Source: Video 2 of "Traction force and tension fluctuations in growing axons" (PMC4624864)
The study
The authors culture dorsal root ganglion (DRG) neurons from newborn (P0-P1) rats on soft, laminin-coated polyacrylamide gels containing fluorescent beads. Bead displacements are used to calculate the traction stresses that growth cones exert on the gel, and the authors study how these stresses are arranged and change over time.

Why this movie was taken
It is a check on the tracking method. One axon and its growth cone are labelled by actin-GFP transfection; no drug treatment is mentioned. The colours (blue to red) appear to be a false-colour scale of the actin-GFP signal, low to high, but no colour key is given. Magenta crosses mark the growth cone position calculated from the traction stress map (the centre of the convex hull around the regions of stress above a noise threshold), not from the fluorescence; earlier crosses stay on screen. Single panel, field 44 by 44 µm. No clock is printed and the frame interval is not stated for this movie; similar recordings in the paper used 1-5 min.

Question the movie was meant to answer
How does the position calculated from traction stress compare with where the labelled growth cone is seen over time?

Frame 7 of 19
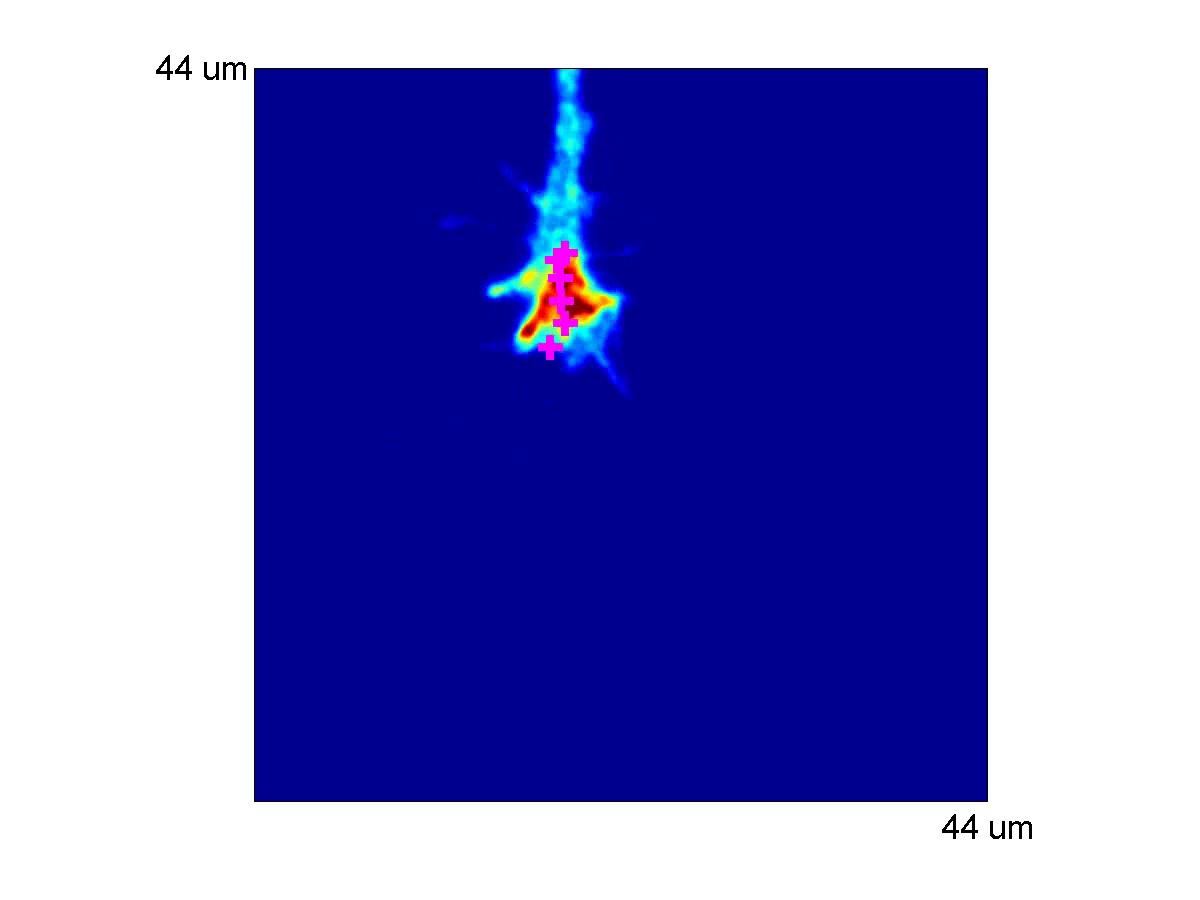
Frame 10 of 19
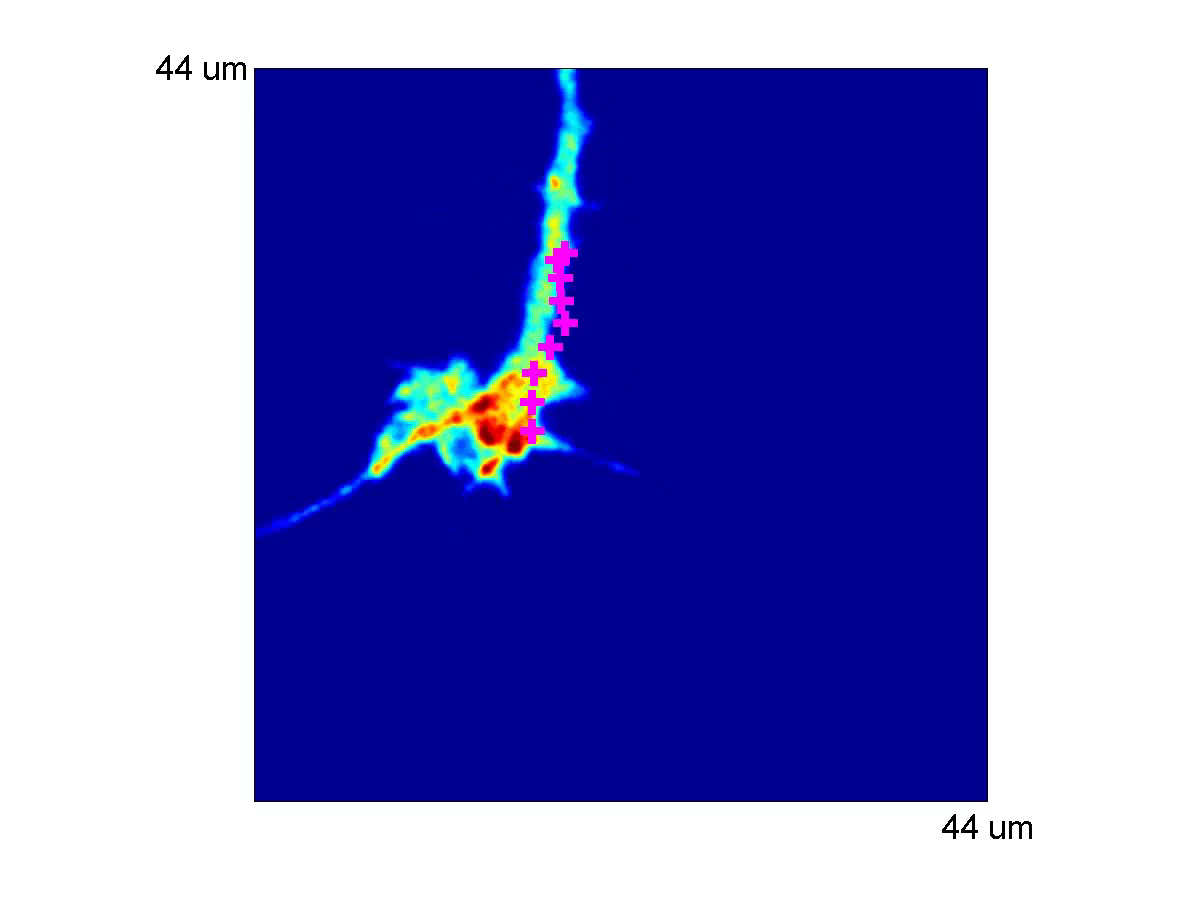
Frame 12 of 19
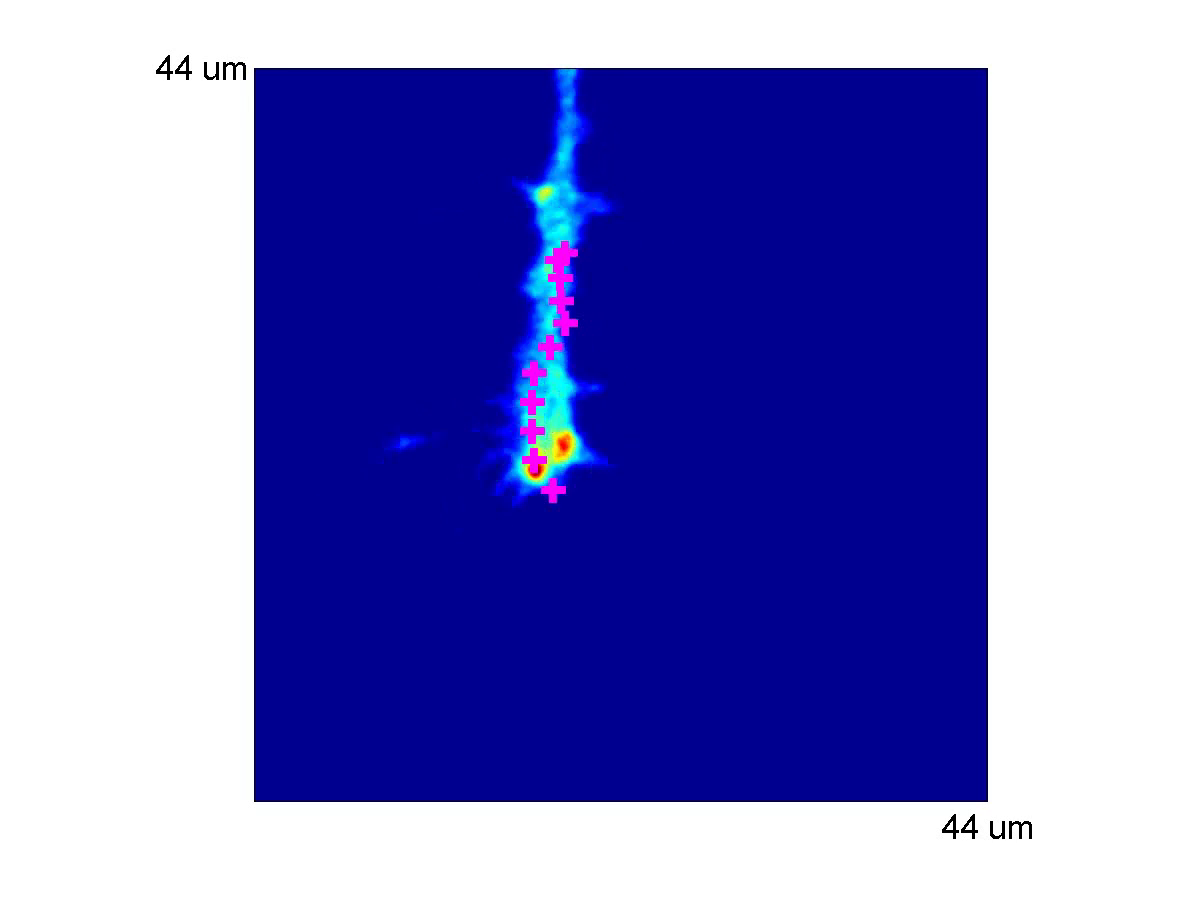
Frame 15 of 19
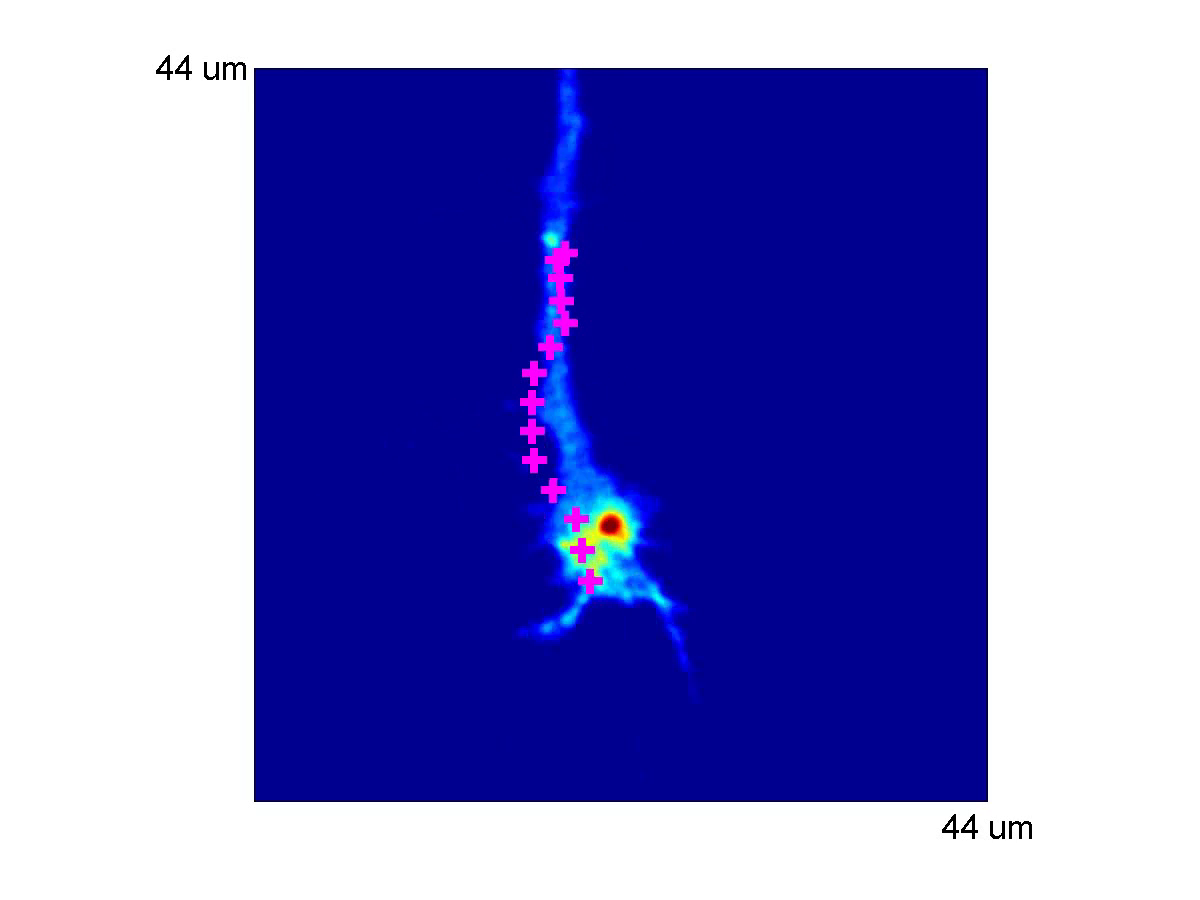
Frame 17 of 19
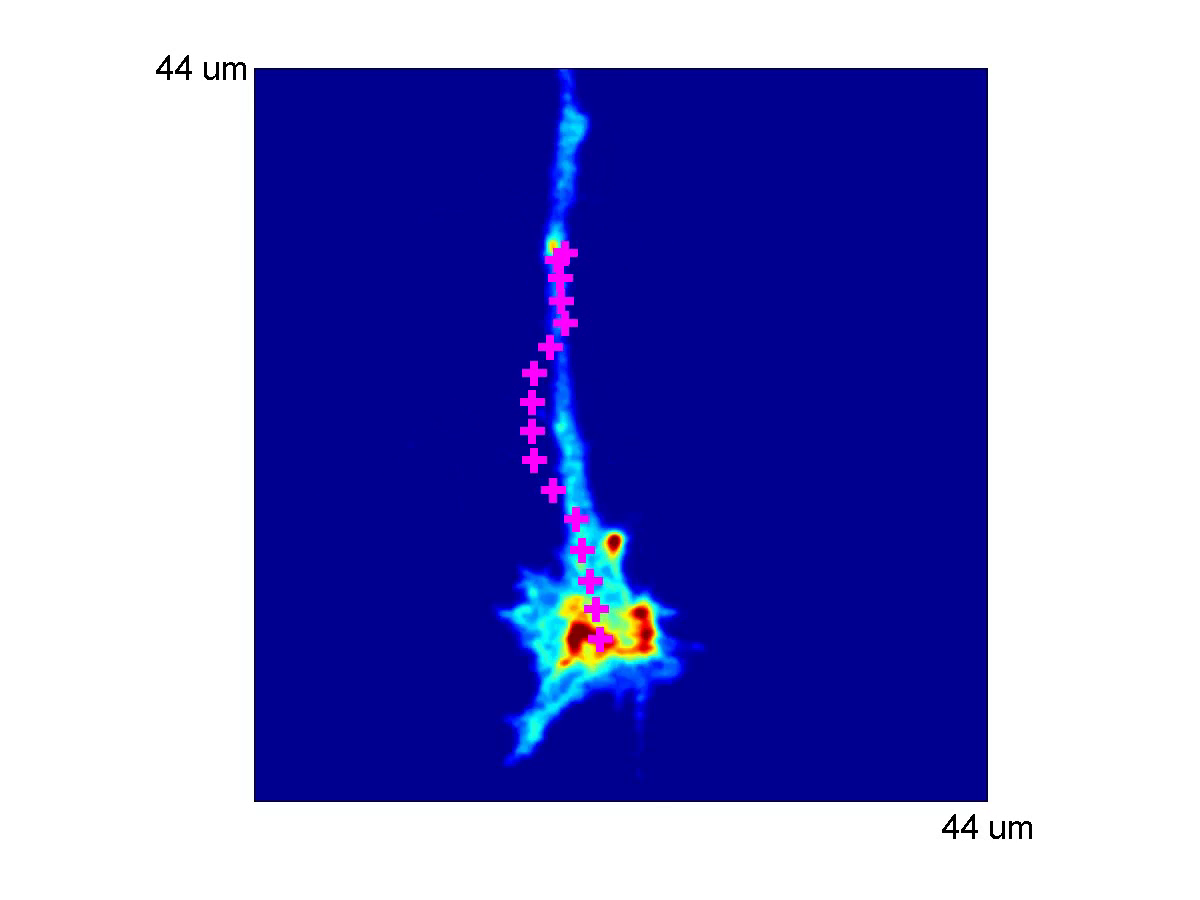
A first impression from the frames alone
A fixed actin hot spot persists on the shaft where the cone once stood and makes small side processes. Seen: a small flank spur in frames 6-7 is followed in frame 8 by a strong local actin-GFP patch. A weaker swelling stays at about the same level through frame 13, while the cone advances many micrometres. Short side processes leave this level in frames 11-12, and a small bump may reappear there in frame 18. The earlier notes missed it. Known: actin patches on axon shafts can precede filopodia and collateral branches. Inference: the former cone site may keep adhesions or actin-nucleating factors and act as an abortive branch site. Display scaling could change its brightness, but not its position relative to the neighbouring shaft.

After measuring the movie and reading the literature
A stubborn side-sprouting spot behind a growth cone
In one nerve fibre, a micrometre-sized stretch left behind by the advancing tip held a flickering actin-rich patch on one side for six frames and put out a short side spike on the other in 12 of 16 frames, coming back once after two frames without it.

The cause of this signal cannot be tested here: the movie has no marker for adhesions, nucleators, microtubules or volume, and only one axon. What can be tested is whether the site is real, and it is.

The movie follows one actin-GFP sensory axon as its growth cone crosses the field. After the colours were inverted, a patch on the left of the shaft stood 1.3 to 1.6 times above the local shaft in 6 of 6 frames from 8 to 13, and in none of the next six. It was off-centre in all six. It was not one fixed object: its position scattered by 0.47 µm, against 0.15 µm for a constant shoulder higher up. A zone with repeated patches describes it better.

On the right, a short process rooted at 7.4 to 8.2 µm exceeded all other tested shaft positions, the shoulder aside, in 12 of 16 frames. It fell to background in frames 16 and 17 and returned plainly in frame 18. In frames 4 and 5 it lay on the cone's own flank, so its root appears to have been kept while the tip moved from 14 to 44 µm.

Several results temper this. The site is not unique: two other stretches once occupied by the cone showed side signal in 5 of 11 and 4 of 13 frames. With fixed windows the right process counts in only 8 of 16 frames. The mean level shows no enrichment in frames 10 to 12, and the shaft is wider at the site, so part of the signal may be volume. Weak late detections sit among compression ghosts. There is a single clear return.

The likeliest reading is ordinary biology. The medium contains NGF. Actin patches on DRG axons are known platforms for filopodia and are commoner near the cone. Mitochondrial position helps set where they form and could hold a site in place. The inference of retained adhesions and an abortive branch is neither supported nor excluded; no pause at this level was recorded.

The source paper does not discuss shaft actin. It uses the movie to check position tracking and leaves branching and pausing to future work; the figures opened show traction only. An older proposal that pausing cones mark branch sites is recalled but could not be opened.

Verdict: a real, partly recurrent site in one axon, a new case of a known kind. A volume marker, a mitochondrial label and imaging every few seconds would decide its cause.

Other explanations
1. A docked mitochondrion or other organelle fixes the site (30%, as a cause compatible with the best explanation). For: mitochondrial position is stated to be a major determinant of patch and filopodium sites. Against: nothing direct; no label, untested.
2. Swelling or membrane excess carrying more GFP, without actin enrichment (20%). For: width rises with signal; no mean enrichment in frames 10-12. Against: off-centre peak in 6 of 6 frames and thin processes; an off-centre bulge is still not excluded.
3. A gel or laminin feature anchoring the site (10%). For: fixed in the field on both sides. Against: no direct test.
4. A pause-marked or abortive branch site, as the reader infers (10%). Against: no pause at y 7-8 is recorded, the tip is already at 12.6 µm in frame 1; the crosses are smoothed and cannot show one; no process grew into a branch.
5. Display or compression artefact (under 5% for frames 4-13, 15 and 18). The excess over neighbouring shaft survives inversion and comparison within each frame.

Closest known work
Nearest opened: PMC8899016 (passages), P0-2 mouse DRG axons with labelled actin. Same: transient patches on the distal shaft give rise to filopodia, at higher rate near the cone. Differs: images every 6 s for 6 min; 25% of WT filopodia outlast 60 s; the passages read do not follow one site over a long recording or trace it back to the cone's flank. What is left as new is only that, in one axon.
PMC6887118 (passages): chick sensory axons; mitochondrial position is a major determinant of patch and filopodium sites. Differs: no inheritance from the cone.
PMC8714070 (passages): hippocampal branches by precursor type. Differs: no fixed shaft site behind an advancing cone in the passages read.
PMC3549987 (opened, no matching passage): zebrafish motor axon branching, judged from title and abstract.
Recalled lead, not tested: Szebenyi and colleagues 1998, interstitial branches from axon regions marked by a pausing cone. Not returned by search; related PMC4063290 and PMC6762708 are not in the open collection. If recalled correctly, the reader's inference restates that idea.

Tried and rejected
One rigid hot spot: rejected, scatter 0.47 µm against 0.15 µm for a fixed shoulder. Left patch persisting to frame 18: rejected, 0 of 6 frames in 14-19. A cone pause at this level: not seen, and the crosses are smoothed. My earlier statement that few other stretches behave this way: narrowed, since two others show side signal in 4 and 5 frames. 'Former cone site' as a label: weak, because all the shaft from about 8 µm on was once cone, and a fixed shoulder at y 3.2, behind the cone from the start of the movie, was as constant as any feature. Spots at y 10.1-10.6 in frames 15 and 17 border the crosses and were not relied on. Automatic row maxima at the neck are affected by cross masking; the site at y 6-8.5 is clear of crosses.

